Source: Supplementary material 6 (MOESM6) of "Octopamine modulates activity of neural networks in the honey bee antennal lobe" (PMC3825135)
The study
The authors image calcium in the antennal lobe, the first olfactory centre, of restrained living forager honey bees, before, during and after bathing the brain in octopamine (1 mM, then 10 mM, then saline wash).

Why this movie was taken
It is one of a set of example recordings. The file is captioned spontaneous activity, but its length (110 frames) and place in the file list suggest an odor response (1-hexanol, 2-heptanone or 1-nonanol); odor and treatment phase are not known. Output (projection) neurons of the right lobe were backfilled with the calcium dye Fura2-dextran. Each coloured patch is probably one glomerulus on a masked black background; false colour should report the fluorescence ratio (340/380 nm), with blue low and red high. Odor recordings ran at 5 Hz, with a 2 s odor pulse after 30 frames; background recordings at 4 Hz, without odor. Playback timing and scale are not given.

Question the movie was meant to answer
How does calcium in the different glomeruli behave over time in this recording, and does it differ between glomeruli?

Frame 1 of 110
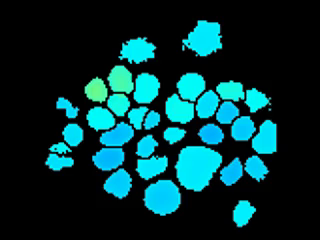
The antennal lobe sorts odors through its glomeruli, spherical knots of neuropil where axons of olfactory receptor neurons from the antenna contact projection neurons and local interneurons. Each bee glomerulus is thought to collect axons expressing mainly one receptor type, so an odor drives a particular combination of glomeruli. Local neurons, many of them inhibitory, reshape that pattern before projection neurons carry it to the mushroom bodies and lateral horn. Fura2-dextran sits only in the projection neurons, so the ratio follows calcium entering this output population, largely as a result of depolarization and spiking, averaged over the several cells serving each glomerulus. Octopamine, a modulator released in arousal and reward, could change this output directly or through the local network; the study tests that, although the treatment phase here is unknown.

About thirty glomeruli are resolved. Each appears to be shown relative to its own average before the stimulus, so differences in resting calcium or dye are already removed, and a high or low ratio means calcium above or below that glomerulus's own norm. Most are near their norm, but two adjacent ones stand clearly higher, a third touching them is slightly raised, and a few scattered glomeruli are lowest. If this is an odor trial, the stimulus is still about thirty frames away, so these differences probably reflect ongoing spontaneous activity, with measurement noise added; one frame cannot separate these.

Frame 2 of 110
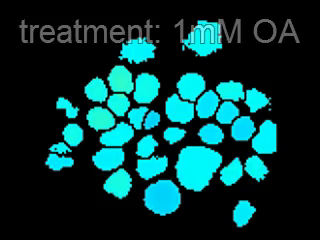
The caption now names 1 mM octopamine, so the treatment phase I called unknown is probably the first, lower dose. With no earlier untreated stretch to compare, nothing here can be credited to the drug.

The projection neurons' calcium levels have drawn closer together. The glomerulus with the highest ratio has dropped almost to its neighbours' level, and its partner has fallen less. Several of the lowest glomeruli, including the elongated one and the one beside it, have risen, while the large round one near the edge and a small central one stay low. Most of the first frame's contrast was therefore short-lived.

Because glomeruli moved in opposite directions, a shared lamp or exposure drift cannot explain it all. Brief, independent bursts of spontaneous firing, with calcium then being cleared, would fit, but a single-frame step could also be measurement noise. If this is an odor trial, the stimulus has not yet arrived.

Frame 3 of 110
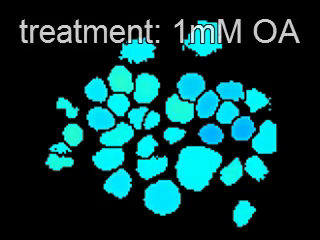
The projection neurons keep fluctuating glomerulus by glomerulus, with no lobe-wide rise or fall. One raised glomerulus in the cluster nearer the left edge of the lobe has dropped below most of its neighbours, while another in that cluster stays raised and the one beside it has climbed. The small central glomerulus and the large round one, low in both earlier frames, have now returned to their own norm, so their lows were brief as well.

Across the lobe, several nearby glomeruli have fallen together, yet one touching this group has risen. Shared inhibition from local interneurons could lower a group like this, but so could a coincidental lull in receptor input, or scattered light and slight movement linking neighbours. The quick drop within one frame also leaves measurement noise likely, because calcium clearance and the dye usually smooth the signal over several frames. These shifts need to persist or recur before they count as bursts, and none can be assigned to octopamine.

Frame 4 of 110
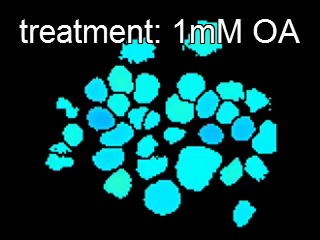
The projection neurons that fell together in the last frame have now parted ways: two glomeruli of that group are back near the lobe's common level, while two neighbours stay clearly low, with at most a slight recovery, and the one between them remains a little low. This weakens the idea of one inhibitory signal holding the whole group down, although brief shared inhibition with unequal recovery would still fit. Lows that last two frames look less like single-frame noise, but two samples cannot settle it.

On the opposite side of the lobe, one glomerulus has dropped to among the lowest and the elongated one touching it has slipped too, while another neighbour has risen slightly. A glomerulus farther along that side has climbed clearly. Such opposed changes are compatible with projection neurons following separate spontaneous input, probably from receptor axons and local interneurons, although noise or slight movement could still contribute. No lobe-wide response has appeared.

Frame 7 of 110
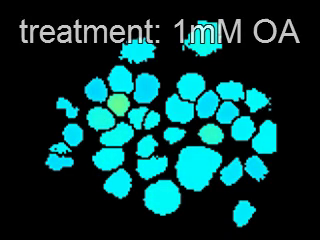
The projection neurons still follow separate courses from glomerulus to glomerulus, and two kinds of fluctuation now stand apart. Some lows persist: one glomerulus in the group farther from the left edge stays low throughout. In the left cluster, another stays low for two more frames, then rises abruptly above the common level just as the neighbour touching it climbs to the highest ratio in the lobe. Lows this long fit weak receptor drive or lasting inhibition better than single-frame noise, and the paired rise could be shared excitatory input, although light scattered between neighbours could also link them.

The highs are briefer. One glomerulus near the persistent low peaks for a single frame and then falls below its starting level, while another nearby goes up, down and up again. At 4 or 5 frames per second, calcium bound to the dye would usually clear more slowly, so noise probably contributes much here. Nothing spreads across the lobe, and these changes cannot be tied to octopamine.

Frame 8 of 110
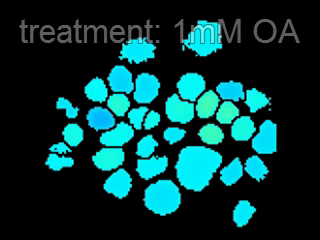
The pair of projection-neuron groups that rose together in the left cluster has split. One has plunged from slightly raised to the lowest ratio in the lobe, while its partner has fallen only partway and stays above the common level. This weakens my suggestion of shared excitatory input, and scattered light alone would not drive them so far apart. A drop this deep in one frame is faster than calcium usually clears, so measurement noise probably contributes, even if inhibition or a lull in receptor drive also took part.

In the group farther from the left edge, two touching glomeruli that were low have risen together to join a third nearby that was already raised, while a neighbour bordering them has dropped. Common receptor or local-network input could lift the pair, but one frame cannot show it. These opposed changes still look like separate ongoing fluctuations, with no lobe-wide response and nothing attributable to octopamine.

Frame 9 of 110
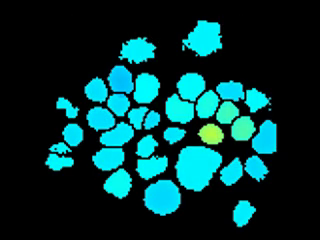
One glomerulus in the group farther from the left edge now gives the best candidate so far for a spontaneous burst in its projection neurons. It was already raised in earlier frames and has now climbed to the highest ratio in the lobe, and a build-up over successive frames fits accumulating calcium better than isolated noise does. One of the touching pair that rose last time stays raised and another neighbour has climbed, while the pair's other member has fallen back most of the way. Shared receptor or local-network input could lift part of this group, but scattered light from the brightest glomerulus may add to its neighbours.

In the left cluster, the deep low has recovered within one frame, strengthening the case that noise contributed. Its former partner and several nearby glomeruli have dropped, while one bordering the cluster has risen. Shared inhibition is possible, but the drop needs to persist. If this is an odor trial, the stimulus is still ahead.

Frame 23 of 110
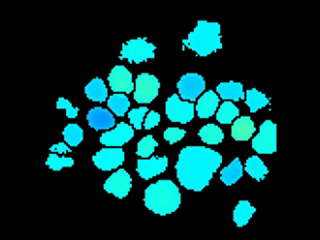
The projection neurons in the group farther from the left edge have gone through a rise, a fall and a recovery, strengthening the case for a spontaneous burst. The glomerulus that led at frame 9 declines over several frames, then stays among the lowest for well over a second before returning to slightly above the common level. Three nearby glomeruli also rise, dip and recover, though less deeply and with different timing. This suggests partly shared receptor or local-network input; scattered light or slight movement could add to the likeness. The long low could reflect inhibition after the burst or a lull in receptor drive.

In the left cluster, one glomerulus climbs gradually from low to raised, and its neighbour follows more abruptly, while another nearby falls from raised to the lowest in the lobe. Such sustained, opposed courses are harder to explain as single-frame noise. No lobe-wide response appears; in an odor trial, this would still be before the stimulus.

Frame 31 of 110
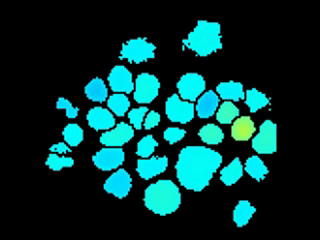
Neighbouring projection-neuron groups now fluctuate together for short spells. In the left cluster, one glomerulus peaks, with two neighbours also rising, then all three fall low together along with a fourth nearby. The first three stay low for several frames while the fourth soon rebounds; the deepest earlier low has already recovered. In the group farther from the left edge, five glomeruli rise together as the left cluster is low, but most drop back by the next frame. One of them then climbs to the highest ratio in the lobe as a neighbour falls low.

Shared receptor drive or local-network input could align each group, and lateral inhibition could oppose them, but one such episode proves neither. Some likeness between neighbours could be spill-over light. The edge of the glomerulus below the left peak brightens with that peak, but this thin rim probably marks overlapping outlines of the two glomeruli, so it is not evidence of spill-over.

An odor would be starting about now. The strong rise, however, was already present a frame earlier, and the last two frames look nearly identical, possibly repeats, so I see no odor response yet.

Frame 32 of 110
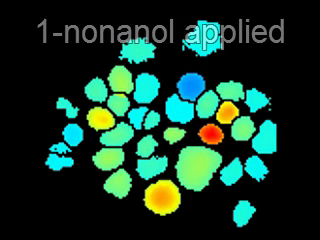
The antennal lobe now answers an odor: the movie announces 1-nonanol, which confirms an odor trial and makes the earlier frames its pre-stimulus activity. The chemical itself is less certain, because the authors also supply this same recording under a 2-hexanol caption. Within one frame, about 0.2 s if recorded at 5 Hz, projection neurons rise together in glomeruli across the lobe, unlike the earlier scattered fluctuations. One glomerulus in the group farther from the left edge jumps from slightly raised to the highest ratio so far. Its upper neighbour, the large round glomerulus at the lower edge and one in the left cluster also climb strongly. Many others rise moderately, including several that were low, while several outer ones barely change.

This graded pattern fits the odor driving receptor neurons of differing sensitivity, though scattered light may inflate some neighbours. One round glomerulus drops to the lowest ratio, and the former leader falls despite brighter neighbours. Lateral inhibition from local interneurons probably contributes, but the drops must persist to separate it from noise or a burst ending. In the same lobe's untreated 1-nonanol trial the same small glomerulus and the large round one are among the strongest and the same round one falls, so this basic pattern does not require octopamine.

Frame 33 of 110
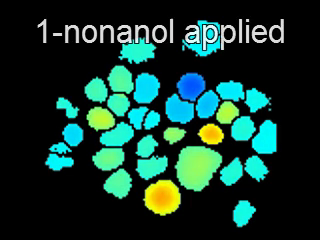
The odor response is already being reshaped while the odor should still be flowing, since a 2 s pulse spans about ten frames at 5 Hz. The projection neurons of the strongest glomerulus and its upper neighbour have fallen from their peaks but stay raised, whereas the large round glomerulus at the lobe's lower edge holds its high level, as do the biggest glomerulus and the small central one. Glomeruli therefore already differ in response time course as well as in strength.

The round glomerulus that dropped last time has sunk further, and the two touching it have slipped below the common level. This second step down strengthens the case for inhibition, probably from local interneurons recruited by the odor, although a burst ending would still fit. Early inhibition or receptor adaptation could also trim the peaks. Less scattered light from the dimming pair may lower its neighbours, and noise may exaggerate such quick drops.

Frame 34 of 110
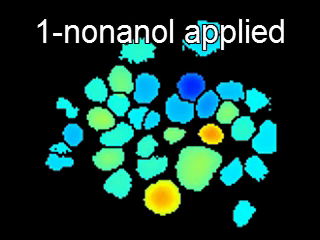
The odor map is sharpening: projection neurons in the responding glomeruli hold their calcium while much of the rest of the lobe slips lower. The strongest glomerulus has stopped falling and edges up slightly, and the large round one at the lower edge and the biggest glomerulus stay level. Meanwhile the lowest glomerulus sinks for a third frame, with the oval one touching it and the next glomerulus along the outer row also falling.

A decline over three frames is hard to put down to noise, and because the strongest glomerulus did not dim, loss of its scattered light no longer explains these falls well. Odor-driven inhibition from local interneurons, silencing ongoing firing while calcium is cleared, fits better, although a burst ending remains possible for the lowest one. Small dips in several outer glomeruli could include shared drift.

The strongest glomerulus's upper neighbour keeps declining, so even these adjacent responders differ in time course, probably through different receptor adaptation or inhibition.

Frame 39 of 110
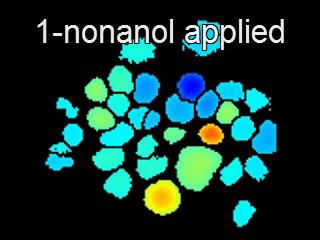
The lobe has settled from onset into a sustained odor code while the odor is probably still flowing. Projection neurons of the strongest glomerulus climb further despite small dips, the large round one at the lower edge eases only slightly, and the biggest glomerulus holds. Continuing receptor drive probably maintains this plateau, although slow calcium clearance can also prolong it. The strongest glomerulus's upper neighbour has stopped declining, so its earlier fall was an early relaxation to a lower plateau.

The lowest glomerulus and the two touching it stay low for the whole second, which favours lasting inhibition by local interneurons over noise. A fourth joins them: the left-cluster glomerulus nearest the lowest one slides over the first half second and then stays down, about as deep as the touching pair. Inhibition, if that is the cause, is therefore not confined to one touching patch, and it spares the raised glomeruli of the same cluster. A large glomerulus at the lobe's right edge now sinks steadily and well below its neighbours, too selectively for shared drift, so inhibition may reach different glomeruli at different times.

In the left cluster, one glomerulus rises quickly and partly relapses, and an outer one recovers from low. These could be delayed responses or ongoing spontaneous activity.

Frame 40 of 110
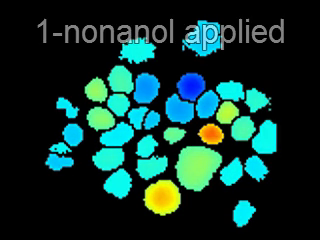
The projection neurons hold the main odor code as the pulse nears its end: the fading caption fits a 2 s pulse at 5 Hz. The strongest glomerulus, the large round one at the lower edge and the biggest glomerulus barely change, so no decay has begun. Lingering receptor drive or slow calcium clearance could both sustain them.

The change is regional. The large glomerulus at the right edge rebounds to the common level after its steady sink, the round one beside it rises above that level, and the strongest glomerulus's upper neighbour and two outer glomeruli climb less. Calcium can rise this fast when firing resumes, so local inhibition may be easing there, which makes lasting inhibition of the right-edge glomerulus less likely. Slight movement at the lobe's edge could also shift them together. The lowest glomerulus and its two touching neighbours recover little, if at all, so any release is not shared across the lobe. One frame cannot establish an odor-off response.

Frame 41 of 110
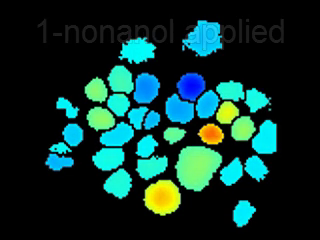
Two projection-neuron groups keep gaining calcium as the odor pulse probably ends. The strongest glomerulus's upper neighbour and the round one beside the right-edge glomerulus rise for a second frame, and the outer glomerulus above them edges up. Two successive steps suggest a real build-up rather than noise. Scattered light from the strongest glomerulus cannot easily explain it, because that glomerulus stays level. Late receptor drive or easing inhibition would fit; an odor-off response is less certain because the rise began while the caption was still visible.

The right-edge glomerulus does not follow, slipping slightly after its rebound. That weakens both shared edge movement and my idea of a regional release, so any easing of inhibition is probably more selective. The lowest glomerulus dips slightly further and its two touching neighbours stay low, showing no rebound yet.

The large round and biggest glomeruli also hold, so the main odor map persists without visible decay.

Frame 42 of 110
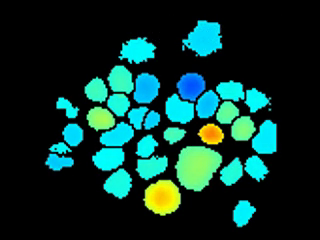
The odor map begins to relax from both ends, and the caption is now gone, consistent with the odor pulse ending. Projection neurons of the lowest glomerulus regain part of their calcium for the first time since their long sink. One of its touching neighbours jumps to the common level and the low left-cluster glomerulus recovers partway, while the oval one barely rises. Resumed firing as odor-recruited inhibition from local interneurons fades would explain this, and the uneven recovery suggests that release differs between glomeruli. A single step could still include noise.

Among the responders, the strongest glomerulus eases slightly and its upper neighbour falls sharply, losing its recent gain. This reversal weakens my reading of that gain as a real build-up or delayed response. Falling receptor drive, with calcium being cleared, probably contributes, but so large a single-frame fall may also include noise. The large round and biggest glomeruli hold, so the lobe's output has not yet broadly decayed; slow calcium clearance or lingering odor could sustain them.

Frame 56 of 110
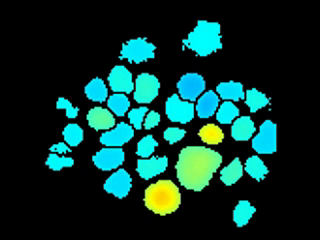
After the pulse, the odor map fades at different speeds in different glomeruli. Projection neurons of the strongest glomerulus lose calcium gradually over the interval, nearly 3 s at 5 Hz, as expected when receptor drive ends and calcium is cleared. Its upper neighbour and the round one near the right edge reach almost the common level within the first second. About 2 s after the pulse these two touching glomeruli rise sharply together for a single frame and drop back, probably a brief shared burst, though one frame leaves noise possible. The large round glomerulus at the lower edge eases only slightly and now has the highest ratio, while the biggest one holds. Clearance at one common rate cannot easily explain such divergence; prolonged firing, from lingering receptor drive or local-network activity, is likely, though clearance may differ between glomeruli.

The lowest glomerulus recovers quickly at first, then fluctuates below the common level, while its oval neighbour stays low. The low left-cluster glomerulus is back at its norm within the first second, briefly overshooting. These recoveries support odor-recruited inhibition fading, perhaps incompletely. No collective rebound marks odor offset. Several left-cluster glomeruli drift down as one beside them rises for under a second, probably resumed spontaneous activity.

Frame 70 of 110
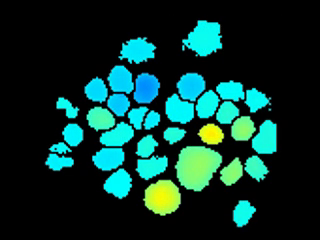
The antennal lobe keeps an afterimage of the odor almost 6 s after the pulse, if recorded at 5 Hz, while spontaneous activity resumes around it. Projection neurons of the large round glomerulus now lose calcium gradually, joining the slow fade. The small glomerulus that answered most strongly also sinks, then rebounds at the end, and the biggest one barely changes. Passive clearance should only decline, so some renewed or continuing firing is likely, although noise could account for a brief rebound.

The oval glomerulus held low since the odor recovers within two frames, overshoots, dips and returns to the common level. Its round neighbour also rises, then sinks again. The right-edge glomerulus recovers too. This supports inhibition wearing off unevenly, but the relapse looks more like ongoing fluctuation.

The left-cluster glomerulus that was low during the odor, and had since recovered, falls again to the lobe's lowest ratio and stays low for over a second, while several others dip together more briefly. Shared local inhibition or reduced receptor drive could do this. Because it had regained its norm in between, this is a new low; it may share a cause with the odor-time one, but that is not shown.

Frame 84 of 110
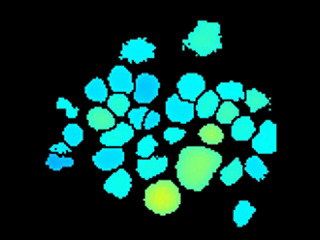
The lobe's odor afterimage keeps fading about 8 to 9 s after the pulse, if recorded at 5 Hz, while spontaneous activity continues around it. Projection neurons of the most strongly responding glomerulus lose their rebound within two frames and then decline slowly. The earlier rebound was therefore a brief burst or noise, and weak evidence for renewed firing. The large round glomerulus also loses calcium gradually but stays highest, and the biggest barely eases, so recovery still differs between glomeruli.

A glomerulus along the lower-left edge rises within a few frames, stays high for two, loses most of its gain in the next and is back at its norm within a second; a single-frame rise follows later. Two successive high frames favour a brief spontaneous burst over noise, but the fall is too quick and uneven to show calcium clearance. Two touching left-cluster glomeruli rise together and drop back within about two frames, leaving shared input or noise possible. Several glomeruli of the group farther from the left edge then dip together for one frame, another sign that neighbours share input or a common disturbance.

The left cluster's lowest glomerulus sinks slightly further, then recovers partway and unevenly over about 2 s, as expected if inhibition eases or receptor drive returns.

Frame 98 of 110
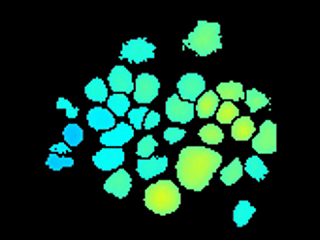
A strong burst without any announced odor now rides on a broader calcium rise across one half of the lobe, starting between 9 and 10 s after the pulse if recorded at 5 Hz. Projection neurons of two touching glomeruli, the strongest responder's upper neighbour and the round one near the right edge, gain calcium over about a second or less to the highest ratios in the lobe, then lose a third to nearly half of the gain over the next second. This build-up and decay fits spontaneous firing followed by clearance better than noise. The pair also rose together late in the pulse and briefly after it, so recurring shared input, from receptor axons or local neurons, is plausible.

Most glomeruli of that half climb too, many by a third to a half as much as the pair, and they stay up when the pair falls, so scattered light cannot explain them. They include quiet ones that had barely moved before and one standing well apart from the others. A broad renewed drive would fit, but so would slow movement or a focus change, because the rise is regional and most of the opposite half changes little. The biggest glomerulus climbs and the strongest responder partly rebounds, ending their slow fade, while the large round one holds.

In the left cluster, the former lowest glomerulus recovers past the common level as a raised one sinks low, then partly recovers, so local activity continues there.

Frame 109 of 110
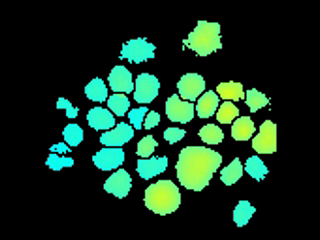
The calcium rise across one half of the lobe persists to the end of the recording, over 12 s after the pulse if recorded at 5 Hz, and now reaches toward the lobe's centre, with different glomeruli peaking on top of it in turn. The oval glomerulus is briefly the highest, then the right-edge glomerulus takes the lead, holds high for several frames and falls partway; the round one beside it peaks again and fluctuates. Their earlier partner, the strongest responder's upper neighbour, fluctuates too, so any input they share must be partial and changing. Staggered peaks suggest activity in separate projection-neuron groups, but they do not show that it passes from one to the next. The sustained rise beneath them could be broad network drive or slow movement or focus change.

In the left cluster, three adjacent glomeruli settle near their own pre-odor norm for about a second, looking low mainly because the other half is raised, so no inhibition is needed. Two left-cluster glomeruli then rise abruptly, together with neighbours, and partly fall back. The sharp bright edge between two glomeruli there probably reflects pixels assigned to the wrong glomerulus.

The large round and biggest glomeruli hold. Glomeruli clearly differ throughout, but octopamine's contribution cannot be read from this recording alone.

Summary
In the honey bee antennal lobe, receptor axons drive projection neurons within glomeruli, and local interneurons reshape that output. Fura2-dextran reports calcium in the projection neurons, shown relative to each glomerulus's own pre-odor average; times assume 5 Hz. Before odor (frames 1–31, about 6 s), distant glomeruli fluctuated independently, while close neighbours tended to move together, with occasional likely bursts. When the odor was announced (frame 32), many glomeruli rose within one frame, unequally. The strongest responder peaked, dipped and climbed again; its upper neighbour relaxed early; the large round and biggest glomeruli sustained their response. Another round glomerulus, two touching it and one in the left cluster fell, probably through local inhibition. Around frame 42, about 2 s after onset, these lows began to recover as some responders eased. The strongest responder then faded over several seconds, while the large round and biggest ones stayed raised longer. Between 9 and 10 s after the pulse, two touching glomeruli burst as calcium rose across one half of the lobe, and that half was still raised at frame 109.

The caption says 1-nonanol, but the authors also supply the same recording captioned 2-hexanol, so the odor is uncertain.

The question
The movie largely answers it. Within this recording, calcium clearly differs between glomeruli. Frames 1 and 8 show different glomeruli leading before odor. Frames 32–34 show graded excitation alongside selective falls, and frames 33 and 42 show that the strongest, large round and lowest glomeruli keep their contrasting states around the pulse. Frames 42–84 show unequal decay and recovery. Much of the map is repeatable: across glomeruli, the response here correlates at about 0.9 with the same lobe's untreated and 10 mM 1-nonanol trials. Its basic layout therefore does not depend on octopamine. The mechanisms remain unproven, because receptor drive, inhibition, clearance, scattered light, movement and noise overlap. Single trials, each apparently with its own display scale and with the odor uncertain here, cannot show a drug effect on strength.

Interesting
First, four glomeruli were lowered during the odor and recovered at different times, and one lies in another cluster. The lowest one also falls in the untreated and 10 mM 1-nonanol trials and with 2-heptanone, but not after washout. This could mean local interneurons inhibit it under several odors. Inhibitory responses are common in bee projection neurons [PMC11377060], and octopamine receptors sit on inhibitory local neurons there [PMC3807565]. I am fairly sure of inhibition, less so of the differences in timing. Repeated trials with GABA-receptor blockers such as picrotoxin would test it.

Second, 7 to 8 s after the pulse the biggest glomerulus kept about nine tenths of its late-pulse rise, the large round one about seven tenths and the strongest responder under half. The biggest one fades slowest in the three other 1-nonanol trials too, so slow decay looks like a property of that glomerulus or its receptors. All three fade more slowly here than in the untreated and washed trials; octopamine, lingering odor or slow drift could each explain that. I am confident of the divergence, not its cause. Recording projection-neuron spikes with measured odor concentration and air-only trials would help.

Third, the late burst came with a sustained rise across half the lobe, including quiet glomeruli. It is absent from the untreated, 10 mM and washed 1-nonanol trials and from a 2-heptanone trial in 1 mM octopamine, so it is not a regular after-effect. It could be broad network drive or tissue movement. I am fairly sure of the burst, unsure of the broad rise. Raw images at both excitation wavelengths, movement controls and silencing the antennal nerve could distinguish these sources.

